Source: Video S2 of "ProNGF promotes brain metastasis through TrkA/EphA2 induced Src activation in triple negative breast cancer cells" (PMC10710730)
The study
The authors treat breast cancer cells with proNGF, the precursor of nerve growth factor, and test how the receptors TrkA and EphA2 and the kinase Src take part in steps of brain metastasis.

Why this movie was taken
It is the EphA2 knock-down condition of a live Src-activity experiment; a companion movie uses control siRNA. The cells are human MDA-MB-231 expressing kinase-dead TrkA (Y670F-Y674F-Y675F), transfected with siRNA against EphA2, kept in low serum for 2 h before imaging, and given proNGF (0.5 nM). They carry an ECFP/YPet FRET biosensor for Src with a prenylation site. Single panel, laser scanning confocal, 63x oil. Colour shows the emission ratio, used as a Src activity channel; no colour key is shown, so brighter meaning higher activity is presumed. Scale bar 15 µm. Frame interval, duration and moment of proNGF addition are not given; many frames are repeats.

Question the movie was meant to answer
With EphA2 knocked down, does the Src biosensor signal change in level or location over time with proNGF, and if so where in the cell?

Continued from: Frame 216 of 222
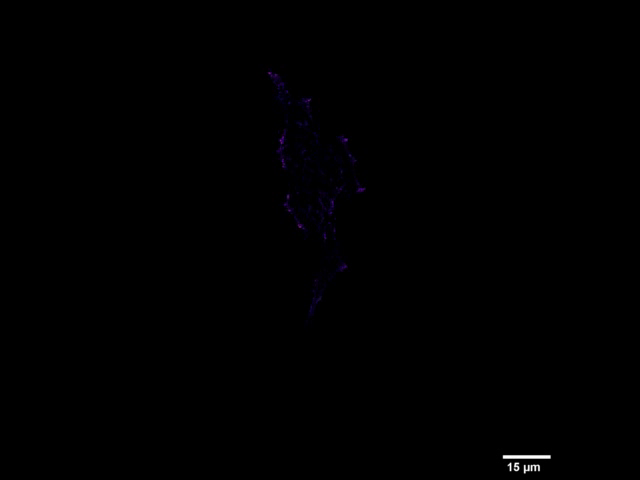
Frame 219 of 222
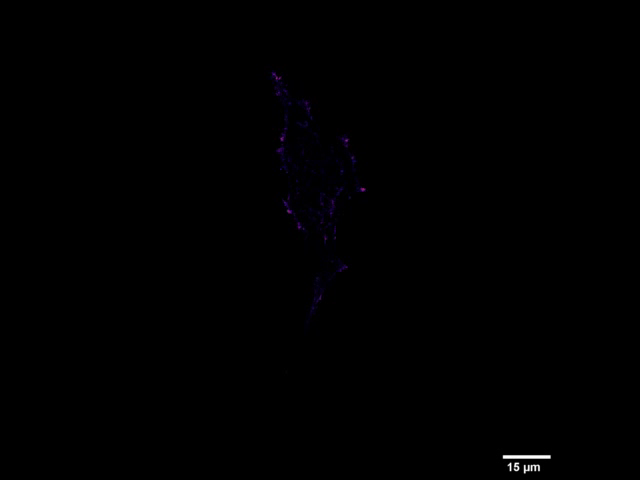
With EphA2 depleted, the cell re-concentrates Src activity at a few edge contacts, again without a cell-wide rise. The pointed corner, which had gone diffuse, condenses into the brightest spot in the cell without advancing, while the thin margin linking it to the nub fades. This repeats the earlier reactivations there and fits Src cycling at an anchored adhesion, though a small membrane fold could also concentrate the signal.

Across the cell, the row of puncta reduces to one compact spot and a dimmer nub pushed out slightly, perhaps a small new protrusion. On the lower concave edge, the brightest spot shifts about 5-6 µm away from the tailward end and the upper end loses its spot as its outline changes, so that edge is less fixed than I suggested.

The upper tip and the projection below it draw in by about 1 µm. The tail keeps its length while its fork brightens again, and a barely detectable trace of the signal beyond it returns. Total signal is close to its starting level. There is still no recognisable proNGF response.

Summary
In this MDA-MB-231 cell, a membrane-anchored sensor reports the balance between Src and opposing phosphatases. TrkA lacks kinase activity, so a proNGF response would need another route, possibly EphA2, which is depleted here. Integrin adhesions can activate Src independently.

Src signal began low and mostly marginal, with one hot spot that faded by frame 6. The neck margin joining body and tail lost most signal by 28 and did not regain it. The pointed flank corner sharpened by frame 28, dimmed by 54, regained signal by 73, advanced 1.5-2 µm between 88 and 107, and then cycled almost in place through 219. Signal on the opposite flank moved among neighbouring sites. Several edge sites brightened together at 133 but fell back by 145. Frames 174-177 show one almost black image, probably an acquisition or focus failure, and the dimness at 178-185 may partly follow from it. Weak body signal stepped up at 193 and stayed up.

The elongated cell largely kept its outline, so it remodelled its edge without obvious spreading or migration. Adhesion turnover probably explains much of this, but adhesions were not labelled. The file holds 60 distinct images; real times are unknown.

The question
The movie answers this partly. There was no sustained cell-wide rise: apart from the black image and the dim images after it, total displayed signal stayed within about 15% of its mean, and the last eight images averaged only about 8% above the first six. Location changed through brief exchanges among edge sites. In addition, weak upper-body signal about doubled between the first and last images while summed edge signal hardly changed. Focus, or sensor on internal membrane, could explain that.

The control siRNA movie, also 60 images, behaves differently. Its displayed signal rises about fivefold, beginning in the first quarter, and concentrates at one end of the cell and a side protrusion while the rear patch shrinks. The contrast supports EphA2 being needed for both the rise and the relocation of Src activity. It remains one cell per condition, with different starting shapes, unknown addition times and possibly different display ranges, so only changes within each movie are comparable.

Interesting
1. Anchorage seems steadier than Src signal. The lower side corner stayed within about 1 µm while its signal rose and fell (54-88, 169-219). Adhesions may outlast individual Src bursts. Oscillating Src activity within single adhesions has been measured in MDA-MB-231 cells (PMC4935953). Confidence is moderate for the pattern, low for mechanism. Image the sensor with paxillin in TIRF, adding a Src inhibitor and a non-phosphorylatable sensor.

2. Protrusion may precede Src activation. At the pointed corner, signal peaked after most of the advance in two episodes (13-28, 88-107), as expected if new integrin contacts release Src. In spreading MDA-MB-231 cells, Src rises almost together with adhesion assembly (PMC4935953), so the delay here may reflect the wait for an adhesion to form. Confidence is low, because folding could brighten the point. Time-stamped imaging with membrane and integrin markers, then local Src inhibition, could test order and cause.

3. Internal membrane may reorganise or gain signal. A loop in the lower body (about 145-185) was followed by branching strands and paired lines toward the tail (193-216), perhaps tubules or folds. Confidence is moderate that structures exist, low that one became the other or carries active Src. If EphA2 loss traps Src activity inside the cell, the interior gain should recur in other knock-down cells at fixed focus. Use z-stacks, endosome and ER markers, and separate donor and acceptor channels.

